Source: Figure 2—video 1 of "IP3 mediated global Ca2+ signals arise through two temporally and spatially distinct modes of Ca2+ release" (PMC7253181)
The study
The authors image cytosolic calcium in cultured human HEK293 cells and use fluctuation analysis to ask how calcium is released from the endoplasmic reticulum through IP3 receptors.

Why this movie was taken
It compares an unstimulated wild-type cell (top row, 'no stimulus') with a different wild-type cell given a weak stimulus (bottom row, labelled 'local'): a brief UV flash (about 100 ms), marked by a 'UV' arrow near 10 s, that releases a small amount of caged i-IP3, a slowly metabolised IP3 analogue. Cells carry the calcium indicator Cal520, are in calcium-free medium with EGTA, and are imaged by TIRF, so signals come from near the plasma membrane. Left: fluorescence ratio (ΔF/F0). Middle: SD image, the noise-corrected standard deviation of rapid (3-20 Hz) fluorescence fluctuations in a 160 ms running window. Outlines mark each cell's TIRF footprint. Right: whole-cell traces drawn in synchrony, ratio in cyan and SD in yellow, on a 0-50 s axis; vertical bars, 1 ΔF/F0 and 1 arbitrary unit. Image scale bar 10 µm.

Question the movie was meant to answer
How do the ratio and SD signals behave over time and space in each cell, with and without the stimulus?

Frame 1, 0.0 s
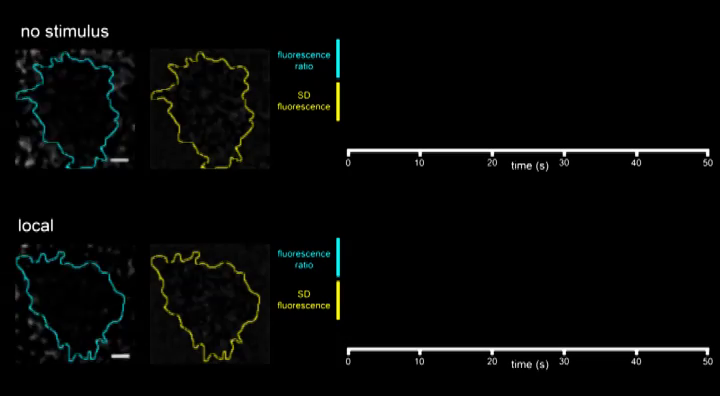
Each HEK293 cell stores calcium in its endoplasmic reticulum, where SERCA pumps hold it far above the roughly 100 nM typical of resting cytosol. IP3 receptors in the ER membrane are the release valves. They open when they bind IP3 together with a little cytosolic calcium, so calcium leaving one channel can recruit its neighbours. In many cell types, clustered receptors near the plasma membrane produce brief local "puffs", and stronger stimulation links these into cell-wide waves. With EGTA and no calcium outside, any rise here should come from internal stores.

The experiment will ask how a small pulse of i-IP3 changes release. Cal520's ratio reports how much free calcium has accumulated near the membrane, while the SD reports how rapidly it flickers, as expected when channels open and close in bursts; smooth accumulation or steady leak would raise the ratio with little SD.

Both cells are now at rest, before the flash. Inside each footprint the ratio is uniformly dark and the SD image shows only faint, unstructured mottle, with no discrete hot spot, so no puff is detectable. Ratio speckle outside the outlines probably reflects division by a very dim baseline, not calcium. The traces have not yet begun.

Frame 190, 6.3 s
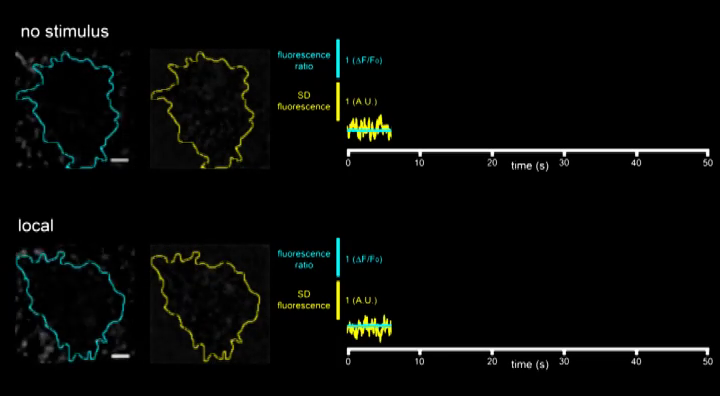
Both cells stay at rest: over about 6 s neither shows detectable calcium release near the membrane. The ratio traces are flat, so calcium entering this layer of cytosol is matched by its removal, probably a slow ER leak balanced by SERCA uptake and plasma membrane pumps. With no calcium outside, this balance does not depend on influx, and any store loss is too slow to register here.

The SD traces jitter by a few tenths of a unit around the ratio baseline in both cells, and no persistent hot spot appears inside either footprint. The small SD peak near 4-5 s in the unstimulated cell has no matching ratio rise or bright site, so it is probably residual photon noise rather than a puff.

Basal IP3 is probably too low to open receptor clusters often enough to be seen. The similar baselines give a reference for judging the flash, still to come.

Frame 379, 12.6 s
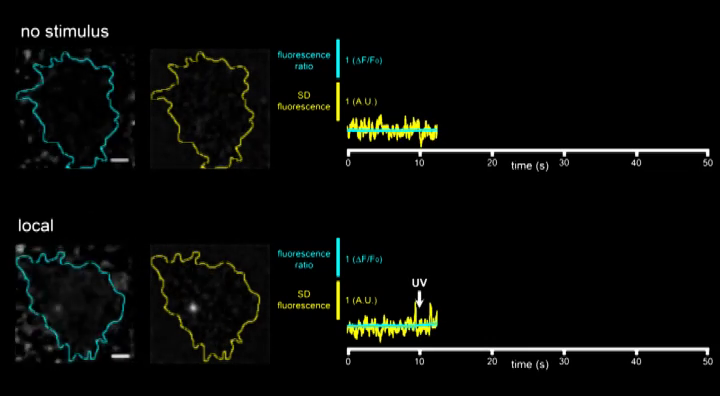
The weakly stimulated cell has begun releasing calcium in brief, local puffs. A compact SD hot spot with a faint ratio glow appears inside it at about 9.5 s. A second site, roughly 12 µm away, fires at about 10.1 s, just after the flash mark; the first fires again near 11.6 s, and by 12.6 s a third, some 10 µm from the first, is active. This suggests fixed clusters of IP3 receptors: i-IP3 primes them, one opening recruits neighbours through calcium, and the cluster then closes, probably through calcium inhibition and loss of coordinated opening.

The first SD spike falls about half a second before the arrow, after more than 9 s without a puff, so it could be spontaneous or reflect imprecise marking of the flash. Its small, recurring site argues against a flash artefact, which should be diffuse.

The whole-cell ratio has crept up by only about 0.05, since each puff releases little calcium, which diffuses and is buffered or pumped away. The unstimulated cell shows no puff; its SD dip near 10 s is probably noise.

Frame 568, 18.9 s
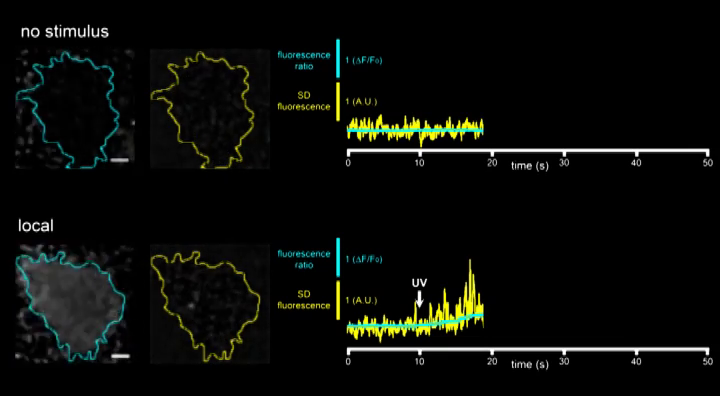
Puffs in the weakly stimulated cell are becoming stronger and more frequent, and calcium is now building up across its whole footprint. SD spikes crowd together and peak near 17 s at about 1.7 units, then shrink. The site active at 12.6 s fires again near 15.7 and 16.8 s, when a neighbour about 7 µm away is also active, and faintly at 18.9 s; at 13.7 s a spot about 10 µm away was active instead. This supports fixed receptor clusters that recover between puffs, while i-IP3 persists because it is metabolised slowly. Rising calcium probably sensitises them further.

The whole-cell ratio climbs unevenly: it hovers near 0.1 from about 13.5 to 15 s, then rises quickly to about 0.26 by 17 s and levels off. Puffs keep to an interior patch about 20 µm across, yet the glow fills the footprint, somewhat stronger over that patch than toward the margins. It is still broad at 17.9 s, when no hot spot is visible, so calcium outlasts individual puffs. It could be spreading from puffs faster than pumps clear it, or also coming from scattered, unresolved channels. No wave is visible.

The unstimulated cell stays flat, arguing against drift.

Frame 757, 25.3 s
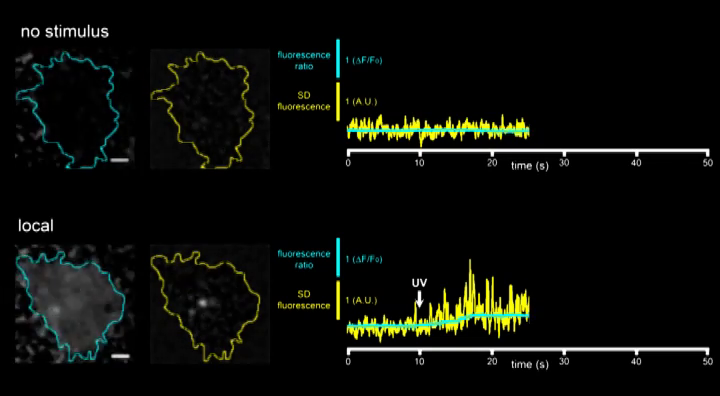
Calcium release in the weakly stimulated cell has settled into a near steady state: puffs keep firing, yet the calcium they feed no longer accumulates. The whole-cell ratio holds near 0.26, so release into this layer of cytosol is probably matched by SERCA uptake and plasma membrane extrusion. SD spikes return near 19.4, 20.2 and 22.8 s at roughly 1–1.3 units, so the release machinery recovers after each lull.

Distinct receptor clusters take turns within the interior patch. A site active at 21.0 s is active again at 23.1 s with another cluster; a third is active at 24.2 and 25.3 s, now brightest in SD. The strongest ratio spot instead lies about 7 µm away, close to the 18.9 s site and with only a weak SD spot, perhaps because that release is steadier or past its rapid fluctuations. Activity remains local and no wave forms, probably because i-IP3 is low and calcium is buffered between clusters.

The unstimulated cell stays flat in both traces. One intense SD flash appears on its outline near 24.4 s, lasts under 0.3 s and does not recur; with no sustained ratio glow and no whole-cell SD spike, it is more likely an artefact at the edge than a puff.

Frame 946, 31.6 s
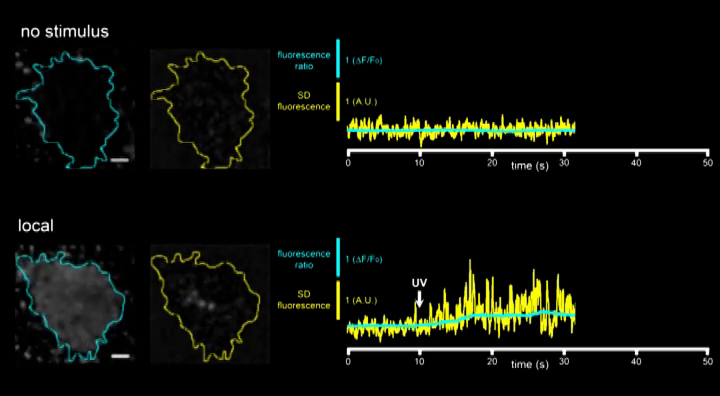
The weakly stimulated cell now releases calcium in bouts separated by lulls, so the steady state at 25.3 s was only approximate. SD spikes crowd together around 26 s, reaching about 1.4–1.5 units, as several separate clusters fire one after another between about 25.7 and 26.6 s, some of them bright in ratio too. One lies within about 3 µm of the 25.3 s ratio spot. The whole-cell ratio rises with this bout, from about 0.26 to 0.36 within some 1.5 s, presumably as calcium from these puffs spreads and mixes.

Near 27 s the SD collapses to about its pre-flash level, apart from a spike near 27.7 s, yet the footprint still glows broadly at 27.4 s and the ratio takes until about 31 s to ease back. Cytosolic calcium therefore outlasts synchronised channel flicker, either because pumps clear it slowly or because a smoother, unresolved release sustains it.

A puff near 29.2–29.5 s opens a new bout, and by 31.6 s several neighbouring clusters flicker weakly. The lull may reflect calcium inhibition of receptors or chance alignment of closures; persistent i-IP3 would permit the restart. No wave forms, and the unstimulated cell stays quiet.

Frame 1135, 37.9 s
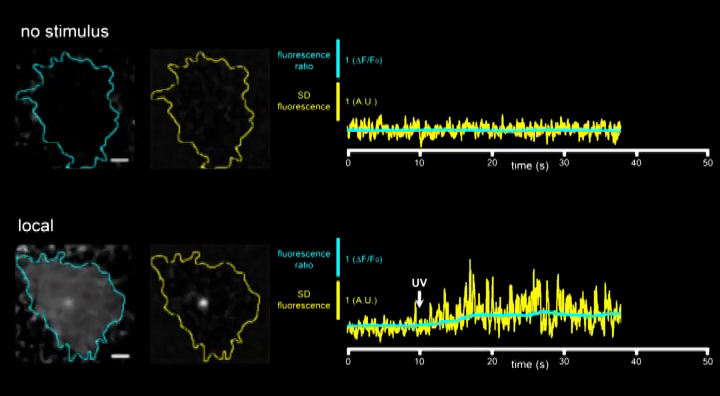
The weakly stimulated cell keeps puffing nearly 28 s after the flash, and its cytosolic calcium, steady near 0.26 until about 35 s, climbs again to roughly 0.32 by 37.9 s. One cluster is strongly active at 32.6 s, and the same site or a near neighbour is weakly active at 33.7, 34.7 and 36.8 s; at 33.7 s a second spot, just over 20 µm away, flickers outside the usual puffing patch. At 37.9 s a cluster that flickered faintly at 31.6 s fires brightly in both ratio and SD. Such repeats fit fixed receptor clusters recovering from inhibition while i-IP3 persists.

Whole-cell SD spikes now reach only about 1.1 units, below the earlier 1.3–1.7, yet the ratio rises. Puffs bunched around 36 s may supply part of this, slower clearance could contribute, or a smoother, unresolved release may supplement the puffs; this one cell cannot separate them. Continued puffing suggests that the stores are not yet exhausted.

The unstimulated cell remains quiet, its brief SD dip near 37 s probably being noise.

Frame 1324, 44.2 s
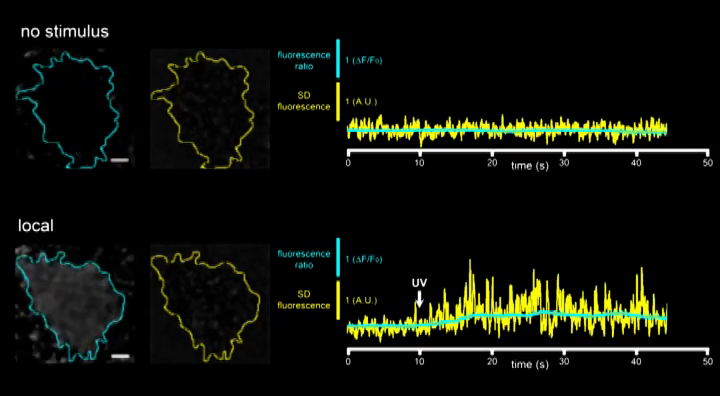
The weakly stimulated cell fires another strong bout of puffs, yet its background calcium now falls. SD spikes reach about 1.3–1.5 units at 40–41 s, so stores can still feed strong puffs. At 41.0 s a patch roughly 10 µm wide flickers beside the 37.9 s site, probably neighbouring clusters firing together by calcium recruitment. By 42.1 s a weaker puff is active nearer the cell edge, and at 43.2 and 44.2 s no hot spot is evident.

The whole-cell ratio slips from about 0.32 near 38 s to about 0.2, even through this bout. The unstimulated cell, still without puffs, also drifts down over these seconds, by roughly 0.05. If the stimulated cell shares that drift, which could be bleaching or a small focus change, up to about half of its fall is not calcium. The remainder would mean that SERCA and plasma membrane pumps are outpacing supply during strong puffing, perhaps because a smoother, unresolved release is weakening or clearance has strengthened. The cell remains above rest without a wave.

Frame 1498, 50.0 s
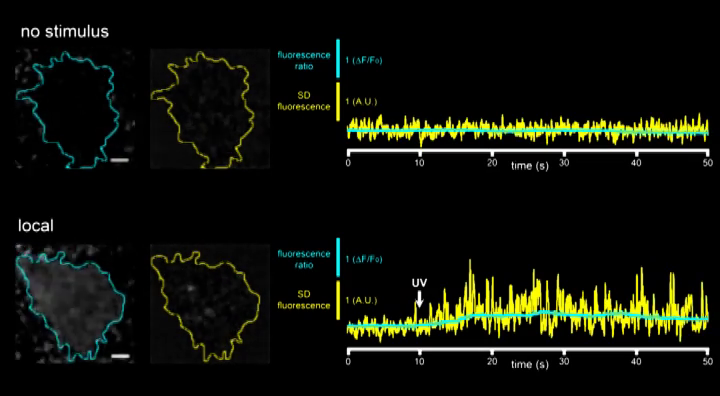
Forty seconds after the flash, the weakly stimulated cell is still puffing, while its background calcium reads just under 0.2, roughly half its peak near 27 s. A pair of SD spikes reaches about 1.4 units at 45 s. One cluster stands out at 46.1 s, close neighbours flicker strongly at 47.1 s, and at 49.3 s the very site that fired the first puff at 9.5 s fires brightly again; a weaker spot remains there at 50.0 s. The receptor cluster there has thus stayed in place and responsive for 40 s. Calcium probably recruits receptors locally, but low i-IP3 and buffering keep release from becoming a wave.

Late spikes match many early ones although background calcium reads lower. Stores can still feed puffs. The unstimulated cell stays puff-free, but its ratio has slipped by about 0.08, so drift or bleaching may explain around half of the decline since 38 s; the rest could be waning smooth release or faster pumping.

Across the movie, i-IP3 turned a quiet cell into one with intermittent, localised SD bursts over a slow, diffuse calcium rise. This cell alone cannot show whether puffs supply all that calcium.

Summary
HEK293 cells hold calcium in the ER, and IP3 receptors release it when IP3 and a little cytosolic calcium act together. SERCA and plasma membrane pumps clear it. With no calcium outside, the rise here most likely came from internal stores.

The unstimulated cell showed no clear puff in 50 s. The other cell was equally quiet until about 9.5 s, when a first local puff appeared about half a second before the flash mark, followed by another site at 10.1 s. Puffs then became stronger and more frequent, peaking in SD near 17 s, while calcium rose unevenly across the footprint to a ratio of about 0.26. Release continued in bouts and lulls, including a clear lull near 27 s, when the ratio peaked near 0.36. The ratio rebounded to about 0.32 near 38 s, then declined to just under 0.2, yet strong SD spikes recurred at 40–41, 45 and about 49 s. Activity moved among fixed, reused sites, probably receptor clusters, nearly all within an interior patch about 20 µm across, and never became a wave.

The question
Without stimulus, ratio and SD both stayed near baseline (0.0–50.0 s). The exceptions were a single brief SD flash on the outline near 24.4 s, probably an artefact, and a downward ratio drift of about 0.08 after 37 s. After weak i-IP3 release, the signals differed. SD came as brief, compact bursts at discrete interior sites (12.6, 25.3, 37.9 s), weaker at 50.0 s. The ratio rose more slowly and across the whole footprint, with small bright spots at some sites, plateaued from about 17 s, then partly declined.

The movie answers the descriptive question clearly for these two cells. It answers mechanism only partly: puffs clearly occur, but whether they supply all the diffuse calcium is unresolved. There is one cell per condition, and the unstimulated cell shows no marked flash, so it does not control for UV alone.

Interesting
1. Ratio and SD uncouple. Near 27 s SD collapsed while the ratio stayed high, and from 35 to 38 s the ratio rose although SD spikes were modest. Slow clearance or a smoother release could explain both. The fall after 38 s despite strong puffs is weaker evidence, because drift like that in the unstimulated cell could account for about half of it. The uncoupling is fairly certain, its cause is not. Test: partly deplete the ER and ask whether puffs and the diffuse rise fail together, while tracking ER calcium; block SERCA acutely to measure leak and clearance. Loading cells with EGTA would not remove puffs, since this slow buffer limits spread of release without perturbing them (PMC8302619).

2. Puff sites are fixed, reused and confined. One site fired roughly 30 times, and the 9.5 s site fired about 20 times, still active at 49.3 s. About 94% of hot spots fell in roughly a sixth of the footprint, though brighter indicator there might help detection. In other HEK293 cells puffs arise at about 65–100 immobile sites (PMC5702060), and in HeLa cells at immobile receptors beside ER–plasma membrane junctions (PMC5686115), tethered to actin by KRAP (PMC8302619). Reuse is nearly certain; that the same anchoring sets this patch is a guess. Test: map puffs against tagged IP3 receptors, KRAP and a contact-site marker.

3. Puffs come in bouts. Shared calcium feedback could coordinate clusters, or chance could. Confidence is low. Test: compare site timings with shuffled event times across many cells.

